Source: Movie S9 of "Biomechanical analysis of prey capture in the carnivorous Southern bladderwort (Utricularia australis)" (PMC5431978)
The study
The authors film single traps (bladders) of the Southern bladderwort, Utricularia australis, together with live Ceriodaphnia dubia, a small planktonic crustacean that is natural prey, and compare the movements of trap and animal.

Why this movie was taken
It is one of 14 similar recordings (event 9). A leaf fragment with one trap was glued to a hollow needle in a small water-filled cuvette at room temperature, and animals were added. Side view through a stereo microscope, transmitted-looking greyscale image, no stain or marker. Recorded at 10,000 frames per second (0.1 ms per frame), played at 10; 113 frames, so about 11 ms if no frames were dropped. No clock or scale bar; this animal is listed as 0.55 mm long and 0.31 mm across. A trap has translucent flexible side walls, antennae and bristles near the entrance, and a trapdoor bearing trigger hairs. The paper's figures show entrances facing left; here the trap fills the left and open water is on the right, so the view may be mirrored (unsure).

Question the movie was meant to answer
How do the animal and the parts of the trap move, if at all, when they come into contact, and how fast?

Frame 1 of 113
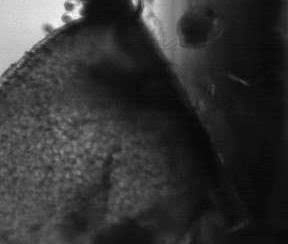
A set Utricularia trap is a water-filled suction chamber whose flexible wall, usually two cell layers thick, stores elastic energy. In other work, glands export water over many minutes, lowering the internal pressure and pulling the side walls inward while an outward-curved trapdoor seals the entrance against a threshold. When prey deflects the trigger hairs, the door buckles inward and swings open within about half a millisecond, the walls spring outward, and water rushes in with the prey before the door recloses [PMC4717191]. Antennae and bristles probably guide animals toward the hairs. Ceriodaphnia swims by beating its second antennae, so the question here is whether it moves, or can escape, on that timescale.

In this frame the trap's mottled wall, probably showing its cells by transmitted light, fills the near side, with small rounded bodies, possibly external glands or attached algae, along its outer margin. Just inside the upper front, a pale wedge ends at an oblique dark boundary, plausibly the closed door above the dark threshold. The compact body with a translucent rim beside the entrance is plausibly the Ceriodaphnia: it has a small dark spot, probably the compound eye, on the side facing away from the trap, and a pale looped appendage beside it that may be a second antenna. Very faint filaments cross the gap from the trap's front to the animal's near flank and may be trigger hairs, so contact is possible but only in projection. The trap is presumably set and unfired, but one frame cannot show its internal pressure.

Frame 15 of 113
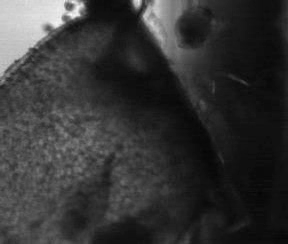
The trap fires: its door buckles inward and starts to swing open. For the first millisecond the door holds back the pressure difference and the trap stays still. Around frames 11–12 (1.0–1.1 ms) the lower part of the dark boundary just inside the upper front breaks inward, leaving a pale patch in front of it, and by frame 15 its edge has swept about 0.2 mm into the chamber. Such a fast sweep across the entrance fits a trapdoor inverting its curvature and giving way to the pressure difference.

The side wall begins to respond at almost the same time. From about frame 13 its cells shift together toward the upper front, by roughly 0.03 mm by frame 15, while the outer margin moves less, as expected if the wall is releasing elastic energy and bulging.

The probable Ceriodaphnia creeps toward the trap at only about 0.005 m/s before firing, then speeds up from frames 12–13, so inflow starts to move it almost as soon as the door gives way. The pale appendage beside its eye-like spot changes from a loop to a more outstretched shape, partly before firing, which could be an antenna moving; it gives the body no visible push. The faint filaments between trap and animal fade as the door buckles, as collapsing trigger hairs would, but they are too faint to prove what triggered the trap.

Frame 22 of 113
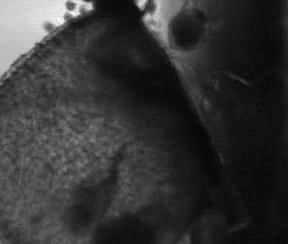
The trap is still firing, and its suction now pulls in the probable Ceriodaphnia. Over about 0.7 ms the animal moves toward the entrance by roughly a fifth of its own width, speeding up from about 0.05 to 0.1 m/s if that width is about 0.3 mm. It keeps a compact outline. The pale appendage trails away from the trap beside the eye-like spot without a clear power stroke, which fits passive drag by inflow. The filaments farther out barely shift, so the flow may be strongest near the entrance.

The door continues inward and upward until the dark band lies close under the roof of the entrance, leaving only a narrow pale strip above it. The passage is therefore largely open before the prey reaches it.

The side wall's cells slide another 0.04 mm or so toward the upper front, far more than the outer margin moves, consistent with elastic energy being released mostly by bulging toward the viewer. The trap's front margin also advances by about 0.03 mm toward the animal, so a little of the closing gap is the trap's own movement, perhaps recoil or a change in wall shape. A dark body with a strand seen through the lower wall starts to drift toward the front and may be earlier trap contents.

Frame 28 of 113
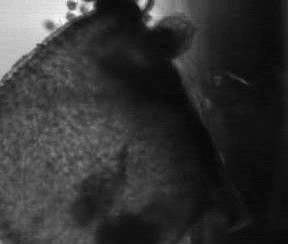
The trap is now swallowing the animal: its suction draws the probable Ceriodaphnia through the open entrance, and the leading part of the dark body passes behind the trap's front margin. The animal speeds up as it nears the opening, covering about half its own width in 0.6 ms, most of it in the last 0.2 ms. At a body width near 0.3 mm, that is a rise from roughly 0.15 to about 0.5 m/s. Such acceleration fits water converging on a narrow mouth. The door stays swung up near the roof of the entrance, with no return movement.

The flow turns the animal as well as pulling it. The eye-like spot, which lay on the side facing away from the trap, travels faster than the body centre between frames 22 and 27, while the pale rim, probably carapace, swings out on the trailing side. No power stroke is visible. The filaments farther out barely move, again suggesting localised inflow.

The side wall's cells have almost stopped sliding by about frame 24, although the prey is still accelerating, so any further filling must come from bulging toward the viewer that this view cannot measure. The dark body behind the wall keeps moving toward the front, farther than the wall itself, which favours loose contents stirred by the incoming water.

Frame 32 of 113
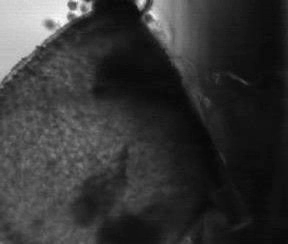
The trap has now engulfed its prey. In 0.4 ms, suction draws the last visible part of the probable Ceriodaphnia past the front margin, and a dark, sharper-edged mass appears just inside by frame 32, seen through the translucent wall. The small dark spot, probably the eye, is now at the deepest, leading corner of that mass, so the flow has swung the animal round until its head leads. Passing behind the trap now seems unlikely, given the speeding approach to one spot and the emergence inside.

The trailing edge leaves at roughly 0.4–0.7 m/s at first and reaches about 0.9 m/s or more before it disappears, using the animal's width as a scale, so inflow was still strong. The translucent rim shrinks as it enters, perhaps because the carapace is turning or squeezed; no escape stroke is visible.

The door cannot be separated from the passing animal, but the region it vacated under the roof has not darkened again, so there is no sign that it is closing yet. The side wall's cells slide slightly back, by about 0.02 mm, so elastic expansion has either slowed or continues only toward the viewer.

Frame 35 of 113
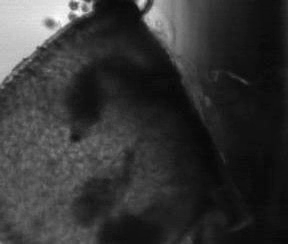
The prey is now inside the trap, and the chamber water is braking it. The probable Ceriodaphnia follows a curved path deeper in, past the threshold, and emerges from the dark front tissue as a distinct oval body seen through the translucent wall. Its emergence and abrupt slowing confirm capture.

The small dark spot at its leading end is plausibly the compound eye, so the animal travels head-first here. Scaled to the animal's listed size, the spot travels at very roughly 2–2.5 m/s, then 1.5 m/s, then 0.3 m/s over successive 0.1 ms steps; part of this is the head swinging round, so the body's centre is probably slower. Drag from slower water probably takes over as the incoming jet spreads, although weakening inflow or wall contact could contribute. The body swings round, perhaps in a recirculating flow; in other work, prey often rotates and loops inside these traps [PMC4717191]. No clear stroke is visible.

The outer margin stays nearly still and the side wall moves little, so this rapid braking has no matching large wall movement in view. With the animal clear of the entrance, the pale patch in front of the door reappears and the space below the roof is still unblocked, so the door is still open.

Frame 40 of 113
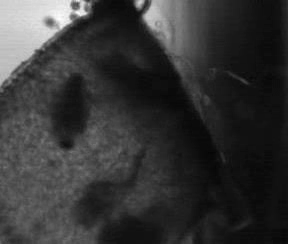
The trap's water has now taken up most of the prey's momentum, leaving the probable Ceriodaphnia to drift with the residual internal flow. Scaled to its listed length, the eye-like spot averages only about 0.15 m/s over 0.5 ms, less than a tenth of its peak entry speed, with no further sharp braking. The spot changes from a projecting tip to sitting almost flush with a broader body. The animal is therefore probably rolling or tilting in recirculating water, although flexing of the head cannot be excluded. No antennal stroke is visible.

The trap itself has not settled. The dark strand behind the wall bends and moves toward the front by several hundredths of a millimetre while the wall's own cells and the outer margin move the other way, slightly inward. The strand is therefore probably loose contents carried by the current rather than a fold of the wall. The door remains swung up near the roof of the entrance, so the way in is still open although the fastest inflow has passed.

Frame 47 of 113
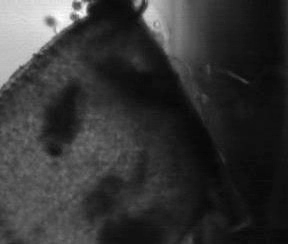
The trap keeps its prey moving on slow residual flow, even though the entry jet's momentum is largely spent. Scaled to the animal's listed length, the eye-like spot drifts at about 0.15 m/s, close to its previous average. The body still travels deeper, away from the front, but its trailing end lags and its long axis tilts by roughly 8° in 0.7 ms. A paler gap now separates the spot from the denser body, which again suggests rolling or tilting; I cannot resolve an antennal stroke, so passive transport remains the simpler reading.

The dark structure behind the wall separates into a faint strand and a rounded mass. The mass moves about 0.05 mm toward the front while the prey moves away from it. Such opposed motion favours loose trap contents in recirculating water. The front margin retracts slightly, consistent with side walls still bulging, although small whole-trap recoil could also do this.

The door is near its widest opening for most of this interval. Only toward frame 47 does the dark band under the roof begin to show a free edge moving back toward the entrance, so the door has been held open for about 3 ms and its return is only just starting.

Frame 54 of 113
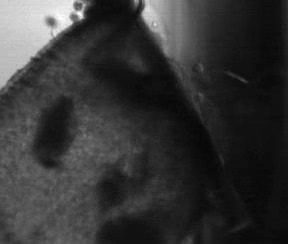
The trap's door is now swinging back. The dark strand under the roof of the entrance sharpens and pivots from its upper attachment toward the front, widening the pale space behind it, while the pale patch in front of it still marks an open passage. Elastic recovery of the door's shape probably drives this as the inflow weakens, and it is much slower than the opening sweep.

Inside, the captured water is probably circulating, carrying the prey inward along one side while loose contents return toward the front. Scaled to its listed length, the probable Ceriodaphnia's eye-like spot advances at about 0.15 m/s, with no sustained braking. The trailing end now keeps pace, so the earlier tilt has largely stopped. The projecting spot becomes a flatter dark edge flush with the body, suggesting rolling, although head flexion is possible; no antennal stroke is resolved. Meanwhile the rounded mass moves toward the front at roughly 0.1 m/s and grows more compact, supporting the recirculation reading.

Outside, a small particle approaches the front margin at nearly 0.1 m/s, farther than the margin itself retracts. Weak inflow therefore probably persists through the still open entrance, although lingering external flow could also move it.

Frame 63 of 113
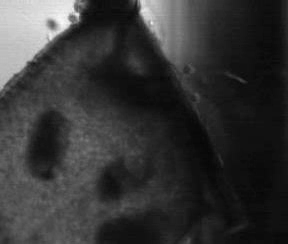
The trap is closing its door while the internal flow weakens. Just inside the upper front, the dark strand, which is the door in side view, swings steadily toward the entrance until it stands almost upright, and the pale wedge in front of it narrows. A shifting wall fold is less likely, because the strand retraces, more slowly, the path the door edge took on opening.

The probable Ceriodaphnia drifts deeper, its eye-like spot moving at about 0.11 m/s on the earlier body-length scale, somewhat slower than before; a minor part of this is the trap wall itself sliding the same way. Its rear swings sideways until the long axis has turned by roughly 8–12°, and a paler edge appears along one flank. Passive turning or rolling is likely, and no antennal stroke is resolved. The rounded mass has almost stopped returning toward the front, so a single steady eddy fits less well unless the circulation is dying away unevenly.

Both the front and the outer margin edge slightly inward, which fits side walls still bulging toward the viewer, or the mounted trap rocking back. Particles by the front still approach at nearly 0.1 m/s, so some water probably still enters through the narrowing gap.

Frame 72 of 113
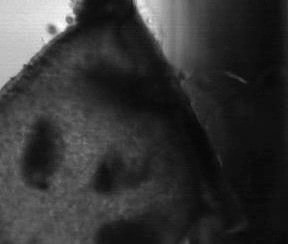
The trap shuts its door. The dark strand just inside the upper front finishes its swing onto the threshold, and the pale wedge in front of it shrinks and disappears by about frame 71 (7.0 ms), roughly 6 ms after firing began. The tissue boundary then lies almost where it lay in the set trap, which makes reclosure the best reading; a watertight seal cannot be seen. In other work on U. vulgaris, a door was also fully reclosed after about 6.4 ms [PMC4717191].

The outside particle slows at the same time: it approaches the front until about frame 68, then stops coming closer and creeps along the margin, as expected when inflow is cut off.

The prey drifts head-first at about 0.1 m/s for most of the interval and slows in its last few tenths of a millisecond. Its rear tapers, probably through rolling, with no antennal stroke resolved. The loose mass resumes moving, at roughly half that speed, toward the trap's upper end and back, opposite to the prey, so some circulation remained.

The upper trap shifts inward by about 0.05 mm while the lower front stays put, suggesting continued wall bulging or bending of the mounted trap.

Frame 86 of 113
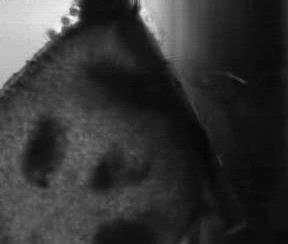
With its door shut, the trap no longer carries its prey deeper. On the earlier body-length scale, the animal's drift falls from about 0.1 m/s to almost nothing within a few tenths of a millisecond of the wedge closing. The loose mass stops moving through the chamber too, so the likeliest cause is that door closure cut off the inflow that was still driving the internal flow, although wall contact or colliding eddies may contribute. The rear of the body swings a few degrees toward the trap's upper front, with no antennal stroke resolved.

Fine straight filaments now project from the front margin into the water just outside the door, from about frame 74–76. They are plausibly trigger hairs standing up again; in other work the hairs regain their orientation once the door resets [PMC5608911].

The trap still changes shape or rocks on its mount. Its upper end shifts by about 0.04 mm, back and inward, while the side wall and the back margin below slide upward by about 0.02 mm, carrying prey and contents with them. Unequal motions fit wall relaxation or bending better than a rigid shift of the whole trap. The particle at the front creeps along the margin and is lost by frame 86, without entering visibly.

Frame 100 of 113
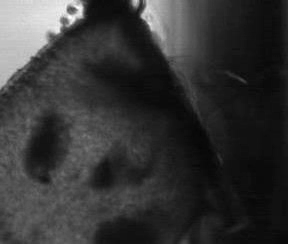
The trap now holds its prey in almost still water, while its own tissue is still settling. The probable Ceriodaphnia no longer goes deeper. It shifts toward the trap's upper front by roughly 0.03–0.04 mm over 1.4 ms, but the wall cells beside it and the loose mass move by comparable amounts in much the same direction. Most of this is therefore the trap rocking back or its wall changing shape, with its contents carried along, rather than a return flow or swimming. No antennal stroke is visible. The interval is too short to show whether the animal can still swim.

Just inside the upper front, the dark band between the door's inner edge and the front margin thins by about 0.04 mm as the paler interior spreads toward the margin, while the lower part stays closed. A closed door bulging outward toward its set, convex shape could do this, as could settling of the surrounding tissue. The fine filaments outside the door still stand out from the margin, which fits a door that stays shut.

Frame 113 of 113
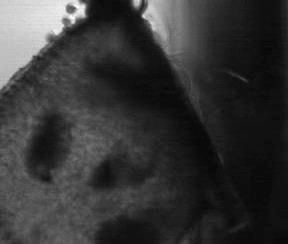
The trap has nearly come to rest with its prey inside, and little driving flow seems to remain. The probable Ceriodaphnia's eye-like spot moves only about 0.02 mm in 1.3 ms, or roughly 0.015 m/s on the earlier body-length scale. Nearly all of that can be the trap itself, because the wall beside it and the front margin shift the same way. The spot stands out a little more beside a paler patch, so slight rolling may continue, with no antennal stroke visible. The loose mass stays almost in place.

The upper front still leans outward by about 0.02 mm, probably late wall relaxation or bending on its mount. The shading inside the upper front is nearly stable, the door stays closed, and fine filaments, plausibly trigger hairs, project from the entrance again.

Overall, the animal vanished into the trap about 2 ms after firing became visible and the door was shut again after about 6 ms, with no visible escape response, so suction moved it passively. In other work, glands then pump water out over many minutes to reset the trap, far beyond this recording.

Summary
A Utricularia trap stores elastic energy in its walls. In other work, a trigger-hair touch buckles the door inward, and the recoiling walls suck in water and prey. Here the trap is quiet for about 1 ms. The door, seen edge-on just inside the upper front, then buckles and sweeps inward (frames 11–17, 1.0–1.6 ms), and the side wall's cells shift by nearly 0.1 mm. The probable Ceriodaphnia accelerates from frames 12–13, reaches the entrance by frame 28 (2.7 ms) and vanishes by frame 32 (3.1 ms), turned so that its head leads. It reappears inside by frame 35 (3.4 ms), its head having peaked near 2–2.5 m/s, and is braked to about 0.15 m/s by frame 40 (3.9 ms). The door stays open until about frame 47 (4.6 ms), then swings back and is closed by about frame 71 (7.0 ms). The prey, drifting deeper at roughly 0.1 m/s, stops within a few tenths of a millisecond of closure. The wall's mottling fades and loses its coarseness, consistent with bulging toward the viewer. By 11.2 ms the trap and prey are almost still.

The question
The movie answers this largely. It shows the animal's movement: the trap engulfs it about 2 ms after firing, at 0.05 rising to roughly 2 m/s or more at the head (frames 15–35), and its own water then brakes it (frames 35–40). An appendage-like structure shifts slightly before firing, but no power stroke or escape is visible, so transport looks passive. The door opens in roughly 0.6 ms, stays open about 3 ms and takes about 2.4 ms to reclose, about 6 ms in all, close to 6.4 ms reported for U. vulgaris [PMC4717191]. The trap's wall and margins move less, by up to about 0.15 mm. Speeds are approximate because the scale comes from the listed body size. Contact is suggested only by faint filaments in projection, and neither a seal nor the hair deflection that triggered the trap is resolved.

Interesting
1. Faint filaments, plausibly trigger hairs, bridge the gap of about 0.2 mm between trap and animal before firing, fade as the door buckles, and similar ones project again from about frame 74 after it closes. Contact by a hair therefore could have triggered the trap while the body was still clear of it. The filaments' presence is fairly certain, their identity and contact less so, and spontaneous firing remains possible. Two-view, higher-magnification filming could test it.

2. The trap's front advances about 0.04 mm toward the prey between frames 13 and 33, is back by about frame 65, and moves outward again after frame 86. This could be recoil from accelerating water, elastic rocking on the mount or wall shape change. The motion is fairly certain, the cause uncertain. Tracking the mount and walls, with different mount stiffnesses, would separate these.

3. The prey's head slows from about 2–2.5 to 0.3 m/s in 0.2 ms, implying deceleration of the order of 1,000 g, and a slow drift then carries the body away from the entrance until the door shuts. Keeping inflow going during closure could stop prey from escaping past a door that closes about four times more slowly than it opens. Braking and timing are fairly certain, benefit speculative. Tracer particles and traps with delayed door closure could examine both.

